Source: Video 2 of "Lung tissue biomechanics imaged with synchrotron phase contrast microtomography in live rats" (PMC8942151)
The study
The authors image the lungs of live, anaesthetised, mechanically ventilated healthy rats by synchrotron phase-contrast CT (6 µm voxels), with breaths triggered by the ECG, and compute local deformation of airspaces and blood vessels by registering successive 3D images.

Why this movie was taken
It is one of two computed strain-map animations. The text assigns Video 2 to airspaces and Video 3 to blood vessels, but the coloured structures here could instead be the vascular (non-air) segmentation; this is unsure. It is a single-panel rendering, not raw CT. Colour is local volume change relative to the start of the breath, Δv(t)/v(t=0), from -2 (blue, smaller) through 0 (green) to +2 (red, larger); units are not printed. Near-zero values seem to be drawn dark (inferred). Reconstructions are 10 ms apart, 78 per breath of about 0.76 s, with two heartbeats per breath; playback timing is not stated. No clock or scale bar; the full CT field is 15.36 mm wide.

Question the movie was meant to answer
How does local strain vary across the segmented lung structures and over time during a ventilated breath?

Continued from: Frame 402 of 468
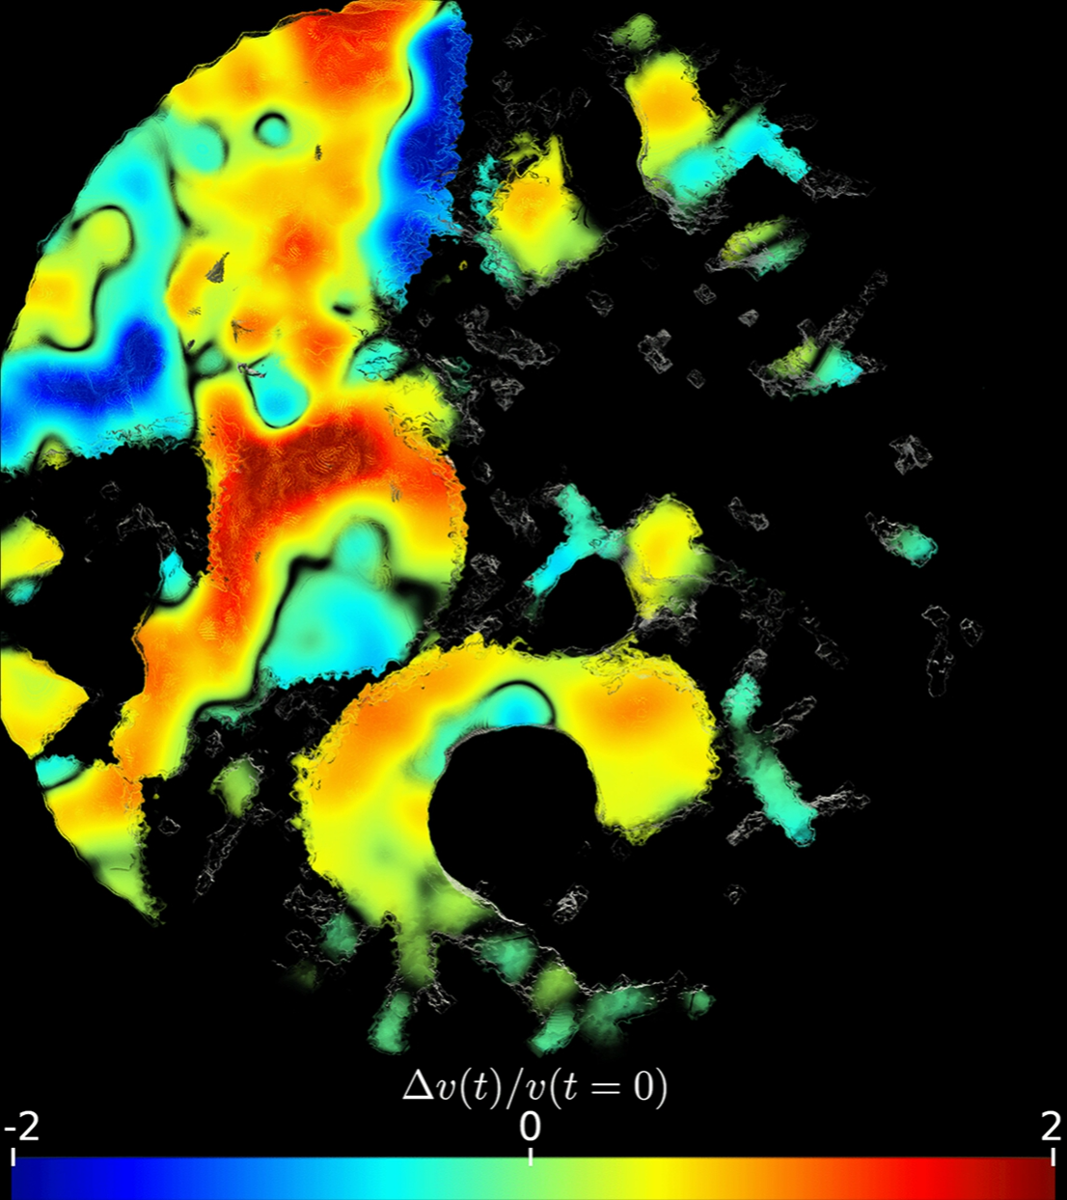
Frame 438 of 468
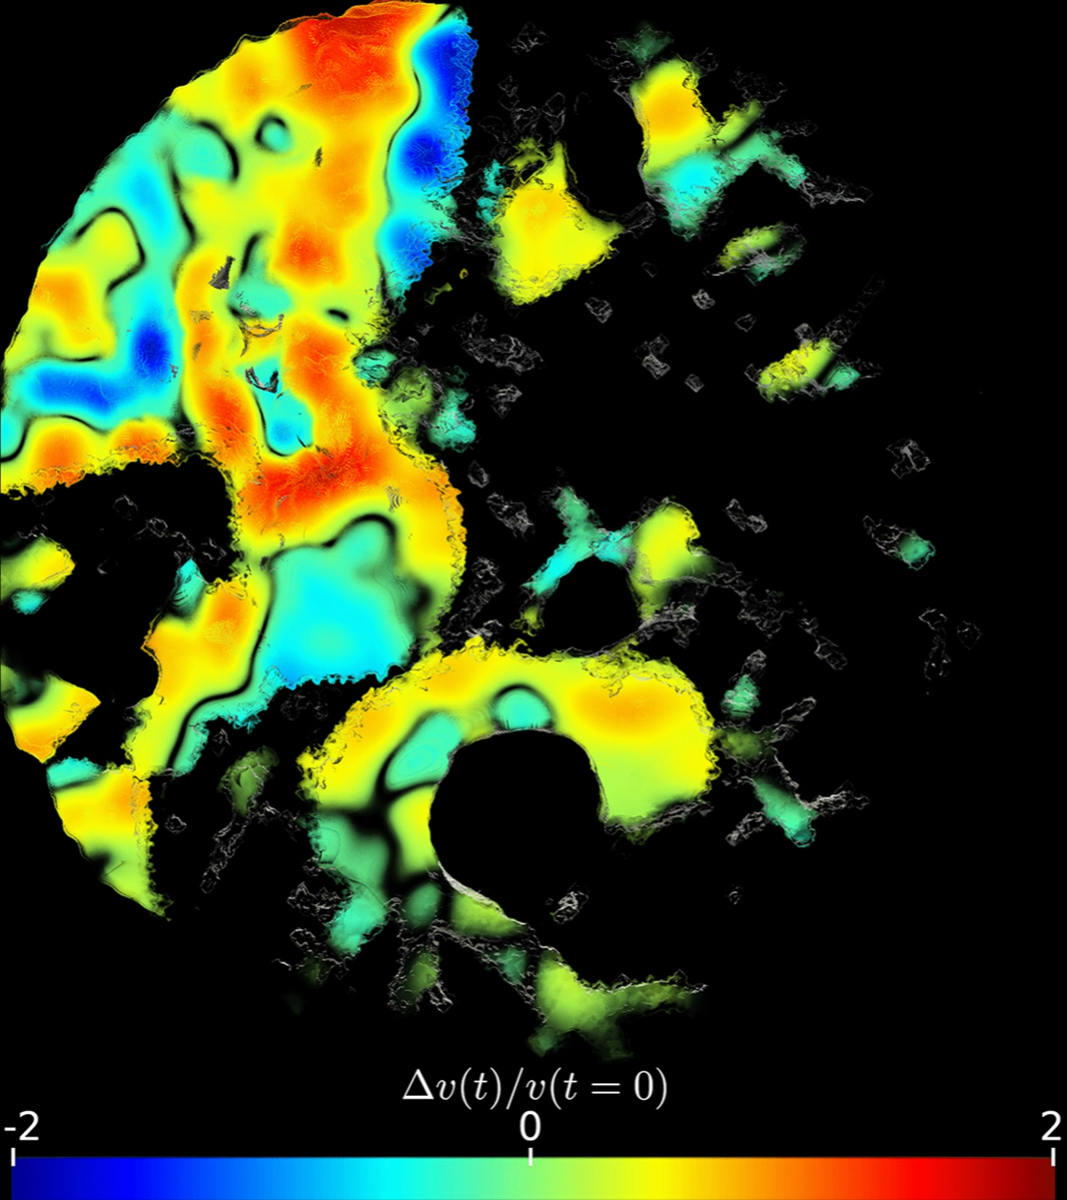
The heart passes from slow refilling into late-diastolic filling, probably with atrial contraction. Central strain barely changes for about 30 ms, then unwinds increasingly fast over the next 30 ms. The heart loses much of its marginal deficit, with its lower border turning to gain, though its lung border hardly moves. The rounded structure visibly narrows on CT and its rim gives up its peak, as an emptying atrium or great vein would.

The heart-side arm falls abruptly after holding steady, with its outer wall and base reaching loss, while the far arm loses only a little gain. A hold followed by a sharp drop is unlike arterial run-off and fits a vein emptied by atrial contraction, as in the first beat about 390 ms earlier. Lower branches meanwhile shift toward gain and the lateral branch partly recovers, so blood may again be pushed back into tributaries.

The lung is also returning: on CT the branches below the bronchus slide back into the section as deflation ends, and that recoil could add to the small-branch changes.

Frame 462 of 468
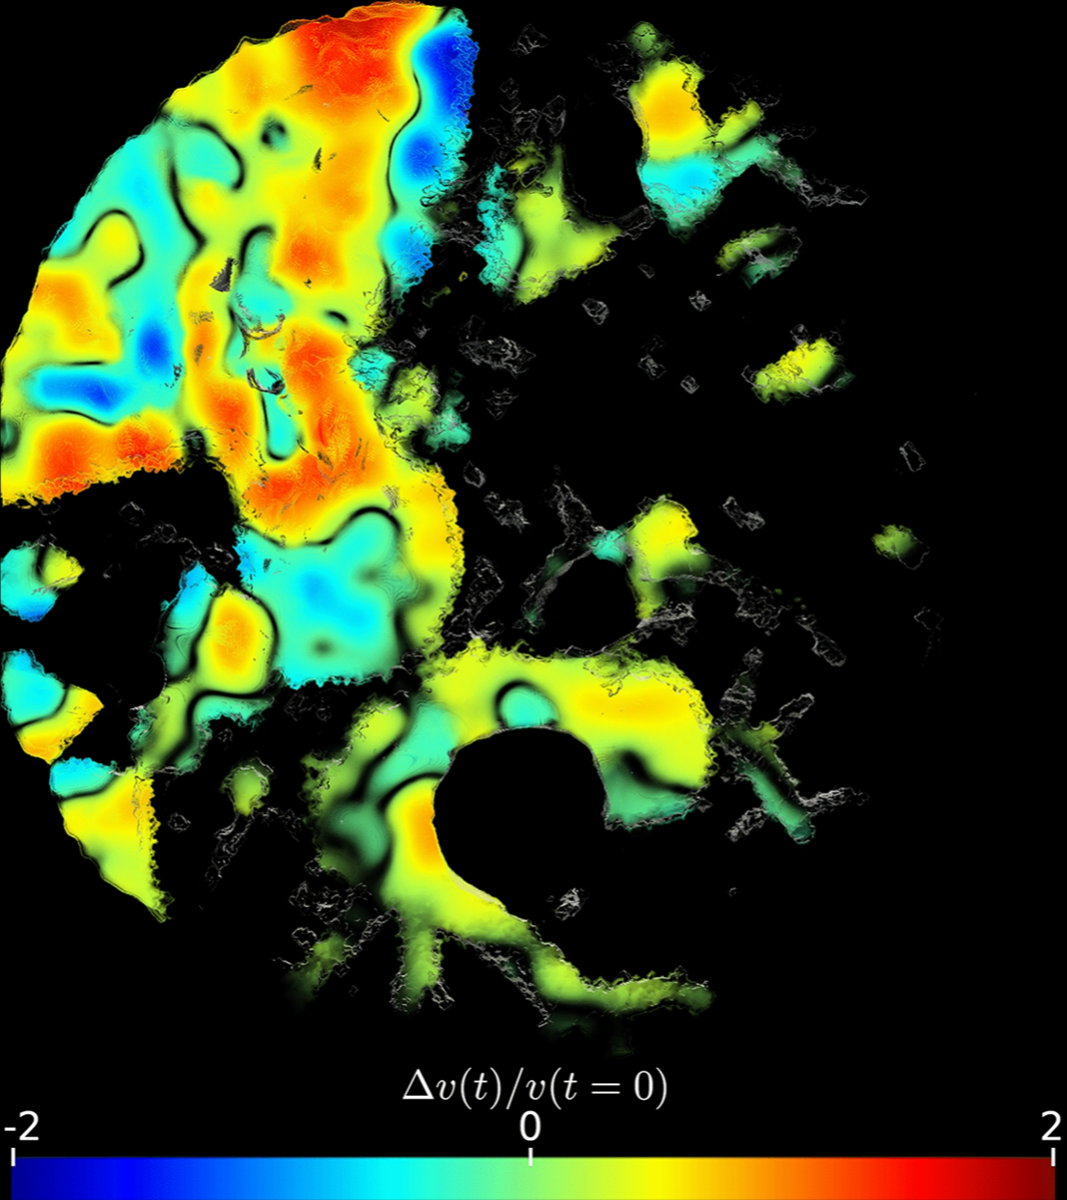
The central vessels finish their late-diastolic emptying and then begin to refill. Over about 20 ms, loss spreads along the heart-side arm and its base. After a nearly steady step, much of that arm and base, with the branches below, swings to gain within roughly 10 ms, most strongly against the bronchus. The same dip-then-jump preceded ejection in both earlier beats, so it probably marks veins refilling as the atrium relaxes. The heart has not visibly withdrawn again, and the far arm keeps declining, with loss at its tip, so the next ejection has not reached the arteries. The vessel beside the heart loses gain, with loss on its heart side.

The breath has closed: by about 760 ms the CT tissue lies within about 0.01 mm of its starting position, and both arms and the heart's border are back to within about 2% of where they began. Strong opposed strains still persist on the map. They are therefore mainly accumulated registration error, largest inside smooth heart and chamber tissue, rather than tissue that failed to return.

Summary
Ventilator pressure, elastic recoil and the beating heart load the lung together, and shared septa and vessel attachments carry those loads outward. The 78 reconstructions, about 10 ms each, follow one breath and two heartbeats. The heart drew away from the lung by about 1.1 mm between 30 and 140 ms, turned back near 190 ms, and repeated this from about 390 ms, turning near 580 ms. The vessels followed two courses. The far arm around the bronchus rose with each retreat (from about 40 and 420 ms), peaked near 120 and 500 ms and then declined slowly, as an artery would. The heart-side arm and its branches emptied as the heart refilled, emptied again in late diastole, and refilled some 30 ms before ejection, as a vein would. The rim of the rounded structure beneath the heart fell only in late diastole, so it is probably an atrium or great vein. Beneath the beats, the companion airspace map rose from about 40 ms, peaked near 320 ms and fell from about 430 ms. Inflation probably helped stretch small branches, but its share was not isolated. Artery and vein labels rest on timing alone, and traction may add to both.

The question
The movie answers this mainly for vessels. Companion CT shows that the mapped structures are heart and blood vessels, not airspaces. Mapped strain is strongest and most opposed where the heart meets the rounded structure, and weaker in small branches (frames 42 and 348). It varies mainly at heartbeat rate, with phase depending on the vessel: the far arm fell while the heart-side arm rose at frames 96 and 348. Directions are supported by CT, where the far arm's cross-section grew nearly 1.5-fold; sizes are not, since its mapped gain was roughly double that and losses beyond −1 are impossible. At frame 462 strong strains remained although the tissue was back within about 0.01 mm of its start by 760 ms, so they are mainly accumulated registration error.

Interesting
1. The heart-side arm dips, then jumps, about 30 ms before the far arm swells (frames 222–252; again at 438–462, where the far arm has not yet followed). Rat pulmonary veins carry cardiac muscle (PMC8773798), so the vein may squeeze blood out with the atrium and refill as both relax. The timing recurs and is fairly certain; the cause is not. Contrast-labelled vessels with ECG and atrial pressure could decide.

2. The large bronchus, about 2.3 mm wide, keeps its CT area within several per cent while the vessels around it swell and shrink, and a small patch against its wall shows loss in frames 42, 204, 348 and 462. The airway may be stiff and confine the vessels within a shared sheath. I am fairly sure of the steady calibre, but not that the patch is tissue strain. Repeating this at several airway pressures would test it.

3. Distant vessels split into paired gain and loss (frames 300 and 348). Heartbeats may shear remote parenchyma, perhaps aiding gas mixing. Confidence is low, because registration can create such pairs. Imaging during a breath-hold, with implanted markers or simulated motion, would help.

